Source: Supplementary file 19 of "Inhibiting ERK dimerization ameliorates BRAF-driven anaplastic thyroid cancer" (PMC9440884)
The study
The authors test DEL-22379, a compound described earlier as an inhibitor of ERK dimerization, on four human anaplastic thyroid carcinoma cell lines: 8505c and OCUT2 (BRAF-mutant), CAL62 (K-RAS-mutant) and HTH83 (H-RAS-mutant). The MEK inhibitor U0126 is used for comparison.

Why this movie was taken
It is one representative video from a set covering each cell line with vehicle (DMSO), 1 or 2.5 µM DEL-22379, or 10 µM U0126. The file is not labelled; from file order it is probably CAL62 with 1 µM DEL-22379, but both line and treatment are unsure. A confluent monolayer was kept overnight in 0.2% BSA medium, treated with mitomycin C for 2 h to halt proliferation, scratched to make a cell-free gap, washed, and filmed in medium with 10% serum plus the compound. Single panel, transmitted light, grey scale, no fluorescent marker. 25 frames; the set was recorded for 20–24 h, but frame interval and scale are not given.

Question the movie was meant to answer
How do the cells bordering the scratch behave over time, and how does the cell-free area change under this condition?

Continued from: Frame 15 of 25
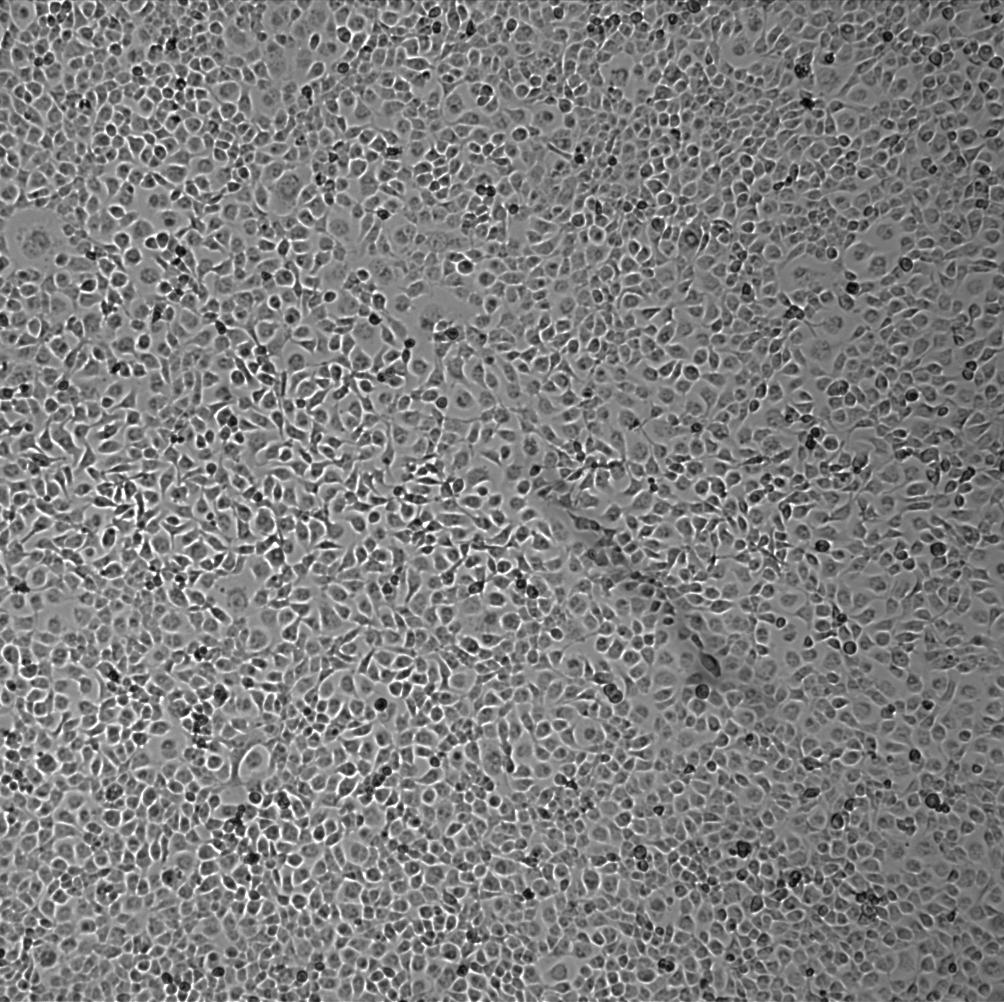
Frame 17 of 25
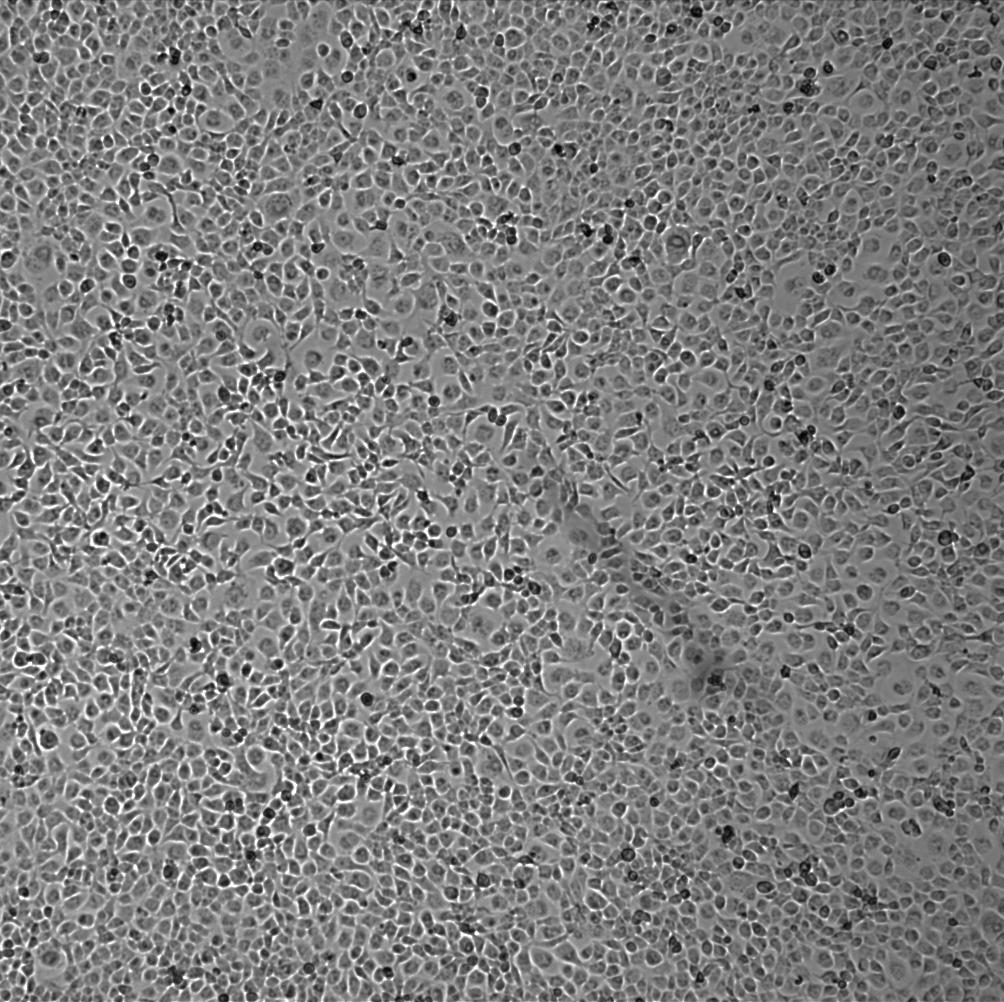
The monolayer is still relaxing towards even density, and the giant cells now show that their changes in shape are reversible. The broad disc inside the upper sheet has lost much of its spread margin while keeping its large nucleus. In the lower-sheet pair, the bright-rimmed cell has lost its complete oval outline and lies in the curve of its neighbour, which spreads around it with an asymmetric edge. Its nucleus is still present and undivided, which supports partial retraction rather than mitotic rounding. Large cells probably alternate between Rac-driven spreading and actomyosin contraction as the space around them changes, although neighbours could also be covering the disc's thin edge.

A cluster riding on the upper sheet and one on the lower sheet have both edged closer to the closure line, so weak inward flow continues. Many former-wound cells are shorter and more polygonal, but spindle-shaped cells persist and neighbours keep rearranging. The scar has therefore become more crowded without settling into a fixed epithelium, and motility continues under this uncertain treatment.

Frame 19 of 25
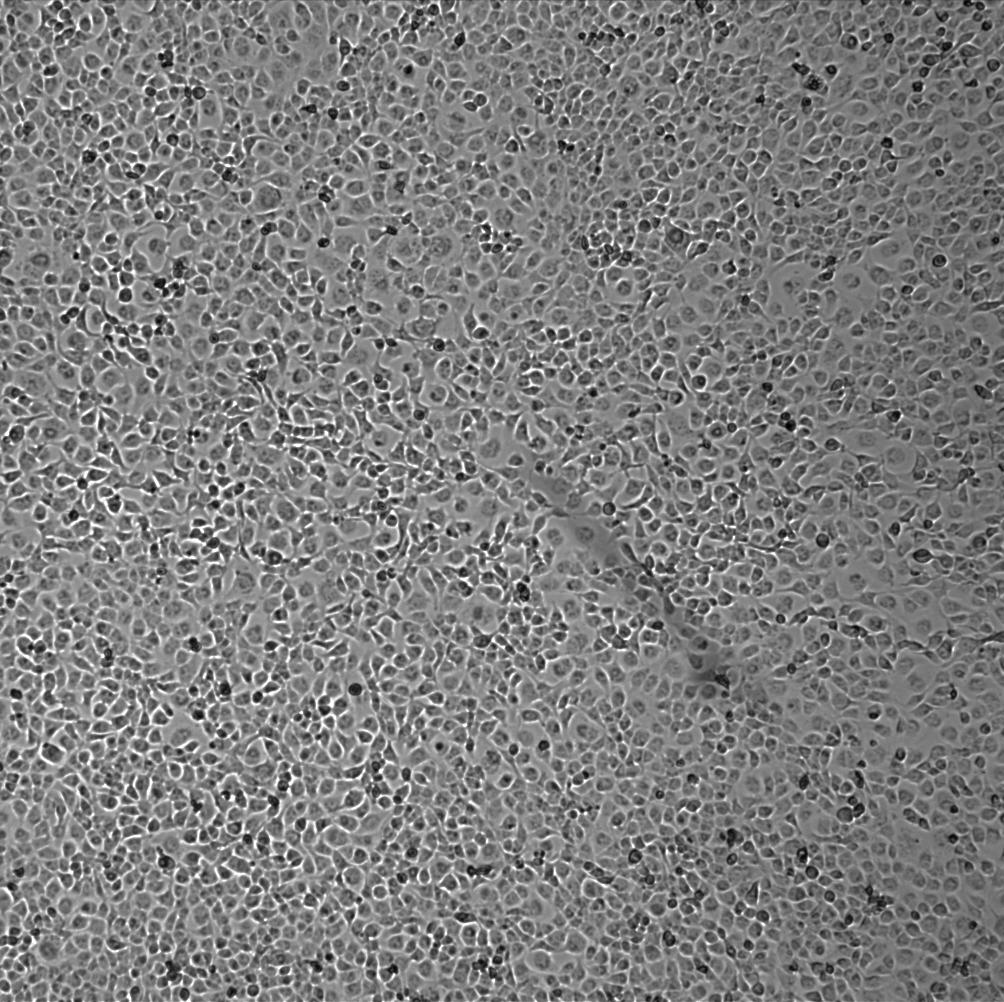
The inward flow has slowed to a small fraction of its open-wound speed, and the cells are now mostly exchanging places locally. The two sheets still converge slightly on average, at about a sixth of the pace seen while the gap was open, but individual clusters move both ways: those on the upper sheet have edged only slightly closer to the closure line and many lower-sheet clusters show no clear shift. The pull from the density deficit has probably largely faded.

Individual motility persists. Small groups in and beside the former wound line up into narrow files or stacks of slender, parallel cells; one long, thin strand appeared and was gone by the next frame, while other groups aligned elsewhere. Elongated cells probably align when they squeeze past each other in crowded space, without the stable junctions that would hold the arrangement. Between such groups, the cells are mostly compact and polygonal.

The compact member of the lower-sheet giant pair first regained a round, bright-rimmed outline and then drew to a tapered shape, supporting repeated, reversible reshaping. Under this uncertain treatment, crowding limits net displacement more than it stops movement.

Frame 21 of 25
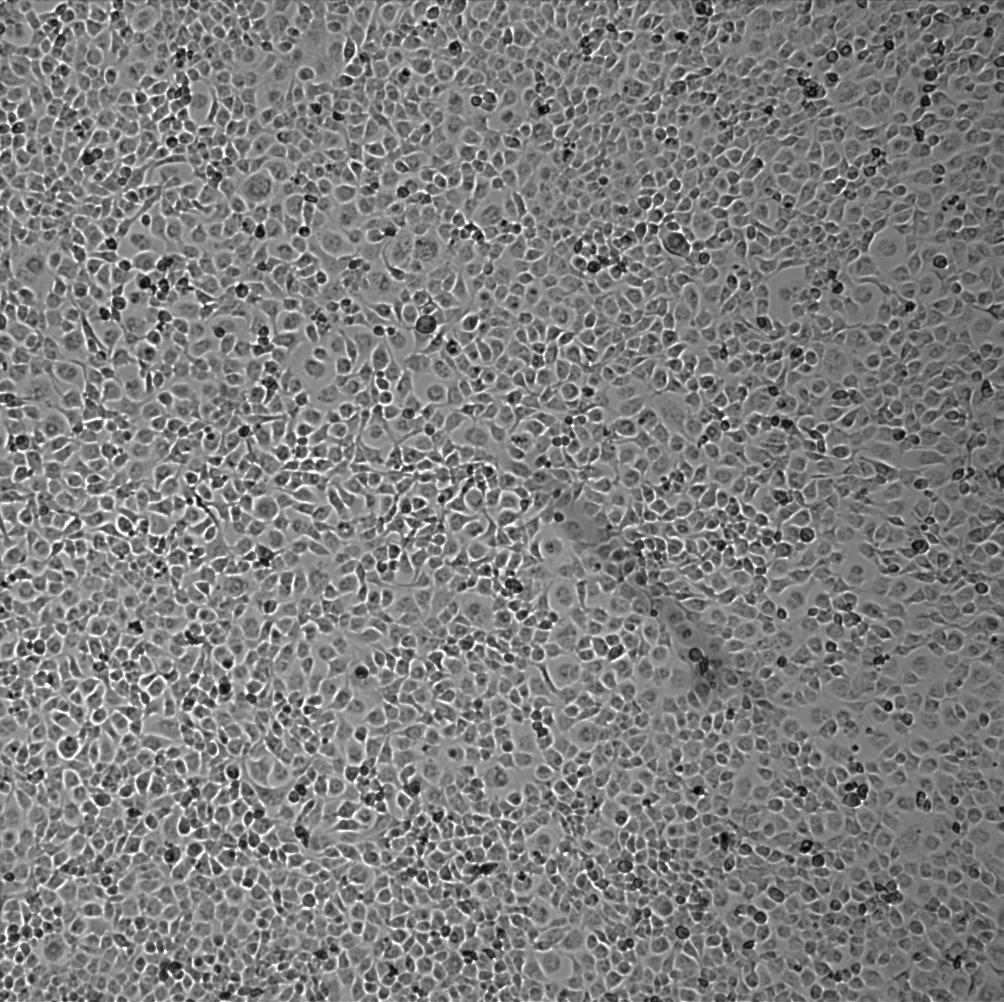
The cells have reached a slowly changing state in which they keep trading neighbours and carry little mass toward the closure line. Clusters riding on both sheets shift in mixed directions, but the average still leans slightly inward from each side, at a pace similar to the previous interval, so a small density deficit is probably still being used up. The aligned stacks in the former wound have mostly broken up, and slender, bent cells have appeared elsewhere, so these files are passing arrangements of crowded, weakly adherent cells.

The giant cells are still remodelling. In the lower-sheet pair, the compact cell has broadened again and shares a curved border with a smaller cell at its side, consistent with repeated spreading and retraction against neighbours. In the upper sheet, two large granular cells are now compact, dark and sharply outlined. They have probably pulled in their margins through actomyosin contraction and loss of adhesion; early death or blocked mitosis are alternatives, and whether they respread should help distinguish these. The sheet around them stays closed, with no sign of widespread detachment under this uncertain treatment.

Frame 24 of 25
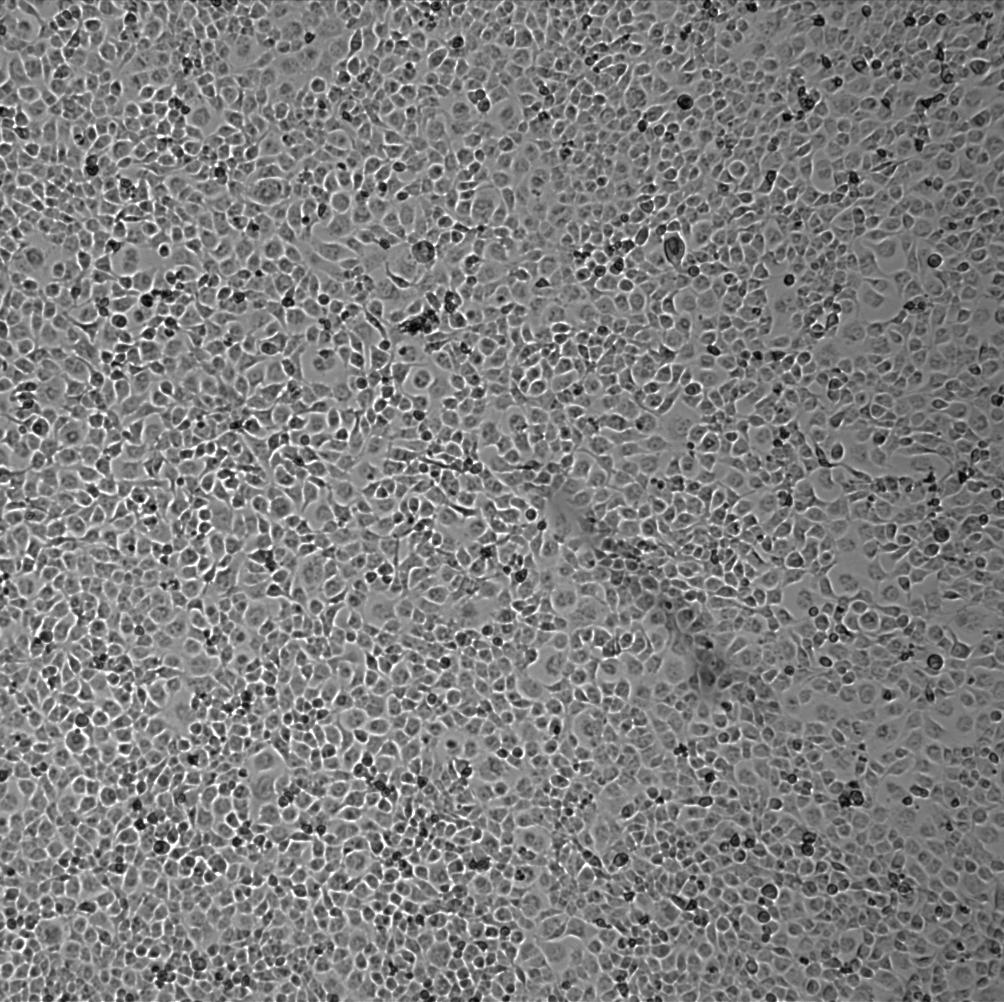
The monolayer remains closed and keeps rearranging locally, but at least one giant cell in the upper sheet now seems to be dying. Of the two compact, dark cells there, one has been replaced by an irregular dark clump, as expected if it condensed and broke up through apoptosis, although debris settling on it could look similar. The other has become an elongated, sharply outlined oval and has not respread. This weakens my earlier preference for simple contraction, at least for the first cell. A third large, granular cell nearby has also become compact and dark. DNA damage from mitomycin C could contribute, but no death marker or control identifies the cause.

In contrast, a giant cell of the lower-sheet pair drew into a bright-rimmed oval, flattened again and now has a spread, angular edge, so its retraction was reversible. Slender cells have again lined up in the former wound. The sheets' average inward drift has fallen to roughly a tenth of its open-wound pace and was hardly detectable by the end of this interval: motility continues with almost no net flow.

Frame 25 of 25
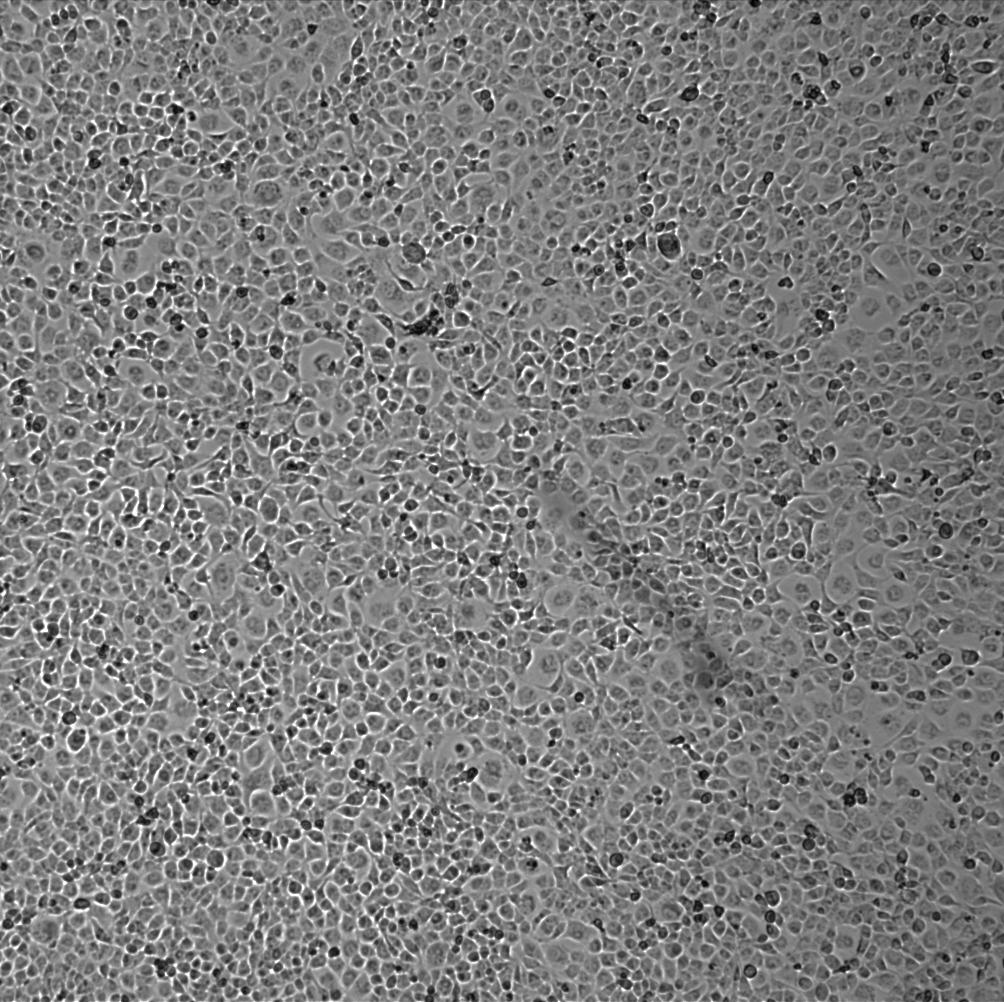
The cells end the recording as a closed but still fluid monolayer. Within this single interval, the slender files in the former wound have broken up and small groups of elongated cells have aligned elsewhere, while clusters on both sheets show no common inward shift. Actin-driven protrusion and adhesion turnover probably continue, but neighbours on all sides leave no consistent direction.

The giant cells still differ. One flat cell at the border of the upper sheet has spread a smooth, rounded lamella around its nucleus, whereas the elongated dark oval farther back has become rounder without respreading. The third compact cell also remains dark and round, so lasting adhesion loss or early death is likelier than brief contraction, although neither is proven. The monolayer has not broken down around them.

Under this uncertain treatment, migration, spreading and inflow of cells from beyond the field closed the wound before mid-recording. The sheets end about a quarter less dense than they began, so division, meant to be blocked, is not needed to explain it. Whether a compound slowed closure requires the matched DMSO movie.

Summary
Scratching gave crowded thyroid carcinoma cells free space, and they filled it by migrating and spreading, the expected route with division blocked by mitomycin C. In such cells, Rac-driven lamellipodia, integrin adhesion and myosin II contraction move the border forward, with RAS–RAF–MEK–ERK signalling helping adhesions turn over; none of these molecules is visible here. If the 25 frames span 20–24 h, each interval is about 50–60 min.

By frame 2 (about 1 h), border cells on both sides had edged forward. Both sheets then advanced equally and with rising speed, leaving little more than a third of the gap by frame 7 (5–6 h). Fronts loosened into single migrants, met by frame 9 (7–8 h) and closed the wound by frame 11 (8–10 h). Followers kept arriving and refilled the loosely covered scar by about frame 15. Inward flow fell to about a sixth of its open-wound pace by frame 19 (15–18 h) and was undetectable in the last interval. Cells meanwhile traded neighbours, and the monolayer stayed closed to frame 25.

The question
The movie answers this clearly for behaviour and closure. Border cells protruded (frame 2), advanced from both sides (frames 5–7), scattered and intermingled (frame 9), and left no cell-free gap by frame 11. The gap fell from 39% of the field to 25% at frame 5, 15% at frame 7, 4% at frame 9 and zero before mid-recording, without slowing until almost no space was left. Later frames show redistribution and cannot report closure speed.

For drug effect, only a cautious comparison is possible. Supplementary files 18–21 look like one cell line, unlike files 17 and 22, and start with similar gaps. If they run DMSO, 1 µM, 2.5 µM and U0126, the gap halved at about frame 7 in DMSO, frame 6 here, frame 6–7 at 2.5 µM, and frame 8–9 with U0126, where open patches persisted much longer. On that reading, 1 µM DEL-22379 did not slow closure while MEK inhibition did. This rests on one unlabelled field each, and ERK dimers were not measured; DEL-22379 is reported to leave ERK phosphorylation unchanged (PMC12692606).

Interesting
1. Giant cells changed shape repeatedly (frames 13–25), including a neighbouring pair in which one compact cell was wrapped by a flat one, while a few others became dark and compact and one probably broke up. Large cells may be especially sensitive to crowding or mitomycin damage. Reshaping is fairly certain; death is not. Follow DNA content and a caspase reporter, with and without mitomycin.

2. A granular remnant lay inert in the gap until the upper front reached it, then moved off with a nucleated cell, across and sideways (frames 6–10). The cell probably carried or engulfed it. The transport is fairly certain, uptake a guess. Label membranes and lysosomes to distinguish riding from engulfment.

3. Cells in the closed scar formed slender files that dissolved within one or two frames (frames 18–25). Weak junctions may let crowded cells slide past each other and stay fluid. The pattern is fairly certain, the cause a guess. Track neighbour exchange while raising or lowering E- or N-cadherin.

4. Approximate counts show the sheets thinning by about a quarter from first to last frame, while the field gained about a fifth more cells. Drift at the two outer edges, together about 17% of the field's height, could bring in about that many, so division need not be invoked, though a little cannot be excluded. Count labelled nuclei, add EdU, and film a wider area.

